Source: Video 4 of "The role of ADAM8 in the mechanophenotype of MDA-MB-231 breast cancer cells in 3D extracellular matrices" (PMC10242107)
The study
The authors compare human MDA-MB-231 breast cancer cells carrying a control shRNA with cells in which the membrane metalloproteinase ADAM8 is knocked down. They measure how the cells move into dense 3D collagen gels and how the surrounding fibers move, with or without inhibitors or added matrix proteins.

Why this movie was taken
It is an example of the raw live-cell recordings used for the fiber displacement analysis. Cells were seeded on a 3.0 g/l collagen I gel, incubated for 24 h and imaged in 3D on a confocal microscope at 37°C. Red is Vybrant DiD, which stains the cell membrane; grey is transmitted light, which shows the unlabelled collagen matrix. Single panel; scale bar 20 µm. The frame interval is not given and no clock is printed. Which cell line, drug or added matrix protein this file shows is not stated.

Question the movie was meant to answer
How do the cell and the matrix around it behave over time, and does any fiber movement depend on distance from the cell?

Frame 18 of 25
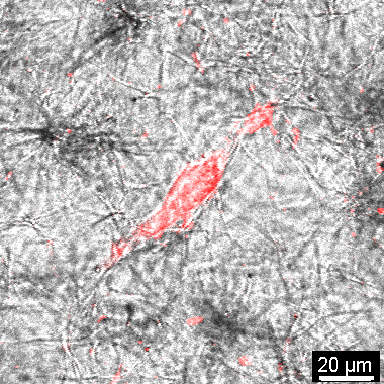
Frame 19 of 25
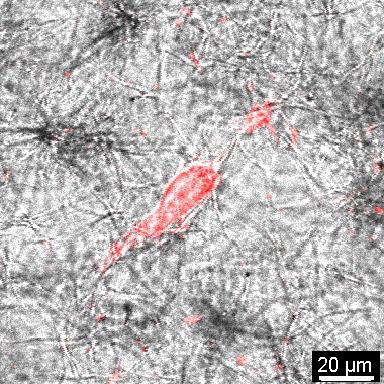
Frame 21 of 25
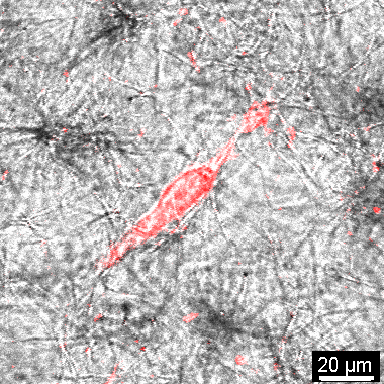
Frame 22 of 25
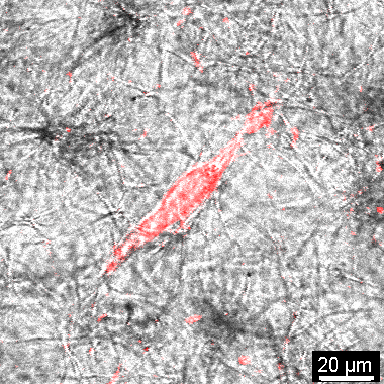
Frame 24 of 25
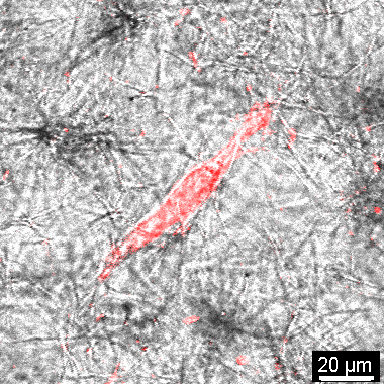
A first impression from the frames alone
The cell nearly empties its rear neck, then refills it along the same strand instead of detaching. Seen: DiD between body and knob fades to wisps at frame 18 and is almost absent at frames 19-20, where the collagen strand beneath is exposed. A thin process then regrows on that line, and by frame 25 the spindle is continuous. The knob keeps its place in the matrix throughout. Known: mesenchymal cells often end such thinning by detaching or tearing the tail. Inference: a tether below the detection limit kept an anchored compartment that cytoplasm later re-entered, so rear release may be a reversible choice. A neck moving out of plane is the main alternative.

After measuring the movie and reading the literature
Cancer cell empties its neck, then reoccupies it
In one movie, a breast cancer cell in a collagen gel lost nearly all visible stain from the neck leading to its fixed far end for about 10 minutes, then a new process grew from the cell body back to that end along the same line.

One cell, one event. A spindle-shaped cell has a knob at its upper-right end, and the neck joining knob to body nearly loses its stain and then regains it. After jitter is removed, neck signal falls to 11% of its frame 13 value at frame 19 and reaches 81% by frame 25. A gap of 7-9 µm spans frames 19-20 and closes by frame 22, about 10-15 min at the interval implied by the supplement. Bleaching, a global focus change or repeated frames do not explain it.

The return comes from the body: its edge advances while the knob-side edge stays put. By frames 24-25 the new process is forked onto a second fibre. This looks like a fresh protrusion using the same line rather than fluid refilling an old tube.

What cannot be tested comes first among the limits. No stack, cytoplasmic dye or adhesion label is available, so an unbroken tether is inferred. Faint red stays on the line, but residue on a fibre would look the same, and severing followed by renewed contact remains possible. A neck leaving the plane also remains possible. Whether the line is collagen or a retraction fibre is unknown.

I looked for a mechanical trace. Collagen ahead of the knob moved outward by about 0.07-0.08 µm while the neck was empty, more than in random places (p=0.004) and more than in any other time window. Three results count against reading this as traction loss: the region was chosen after a map; across the whole movie collagen position does not follow the neck, and in frames 1-16 the sign is opposite; and image texture there changes, as fibres leaving the plane would cause. It is suggestive only.

None of the other three movies repeats the sequence: SV2 abandons fragments, SV1 a faint remnant, SV3 has no comparable neck. The supplement names this cell as ADAM8-knockdown with fibronectin, but one cell links the behaviour to neither. "Rear" is also loose, since the opposite end retracted early and extended later.

The paper seems to show this cell before the event in Fig. 1C. All five figures, S1 and the supplement text contain no account of the event. Mixed stable and retracting adhesions in 3D collagen are known, as is return to used ground. What is left is a modest single example.

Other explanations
1. Neck moved or tilted out of the displayed plane: about 0.2. For: one plane, no stack; in-plane red total rises late; matrix texture correlation ahead of the knob falls during the event. Against: body and knob stay stained and sharp, global matrix sharpness constant.
2. True severing, then a new protrusion reaching a detached fragment: about 0.13. For: 7-9 µm gap over two frames, fragments are left behind in SV2, collagen excursion outward. Against: faint red on the line, though this may be membrane residue.
3. Bleaching, drift, duplicated frame or display clipping alone: about 0.02. Against: checks. Clipping does exaggerate the emptiness.

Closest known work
Nearest opened: PMC4643399 (passages). Fibroblasts in 3D collagen hold stable adhesions in some places and retract in others depending on stiffness, contractility and fibronectin/integrin coupling, and pull matrix inward at both ends. Same: held ends and retracting parts in 3D collagen. Differs: labelled adhesions, retraction at the leading edge; no emptied and reoccupied neck in the passages read. What is left as new: one recorded sequence of near-empty neck, place-holding end and re-protrusion to it.
PMC8257581 (passages): MDCK cells on lines reverse and favour visited ground through deposited footprints. Same: reuse of a line. Differs: 2D, hours, whole-cell reversal.
PMC6863396 (passages): rear retraction in 3D matrix via caveolae and RhoA. Differs: persistent retraction, no re-entry found.
PMC8234170 (passages): breast cancer motility on thin fibres; nothing on re-entry found.
Not opened, search openings only: PMC7153896, PMC8942371, PMC6853323. Nine searches; absence of an exact match is weak evidence.

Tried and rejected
Granule count in transmitted light: too few dark pixels, inconclusive. Distance bins around the knob: no clear signal, nearest bin empty. First near-knob tiles partly overlapped the knob; replaced by tiles excluding the cell. Whole-movie link between collagen and neck signal: failed (rho -0.16); sign reversed in fr 1-16. The claim that the collagen result rules out defocus: dropped, because texture correlation there falls too. Opposite cell end also shifted outward 0.034 µm, so the relaxation may be whole-cell. A second matrix patch moving cellwards near the fork at fr 22-25 was not pursued. The first version of this report gave 0.75 for the main reading and 0.3 for the novel case; both lowered.

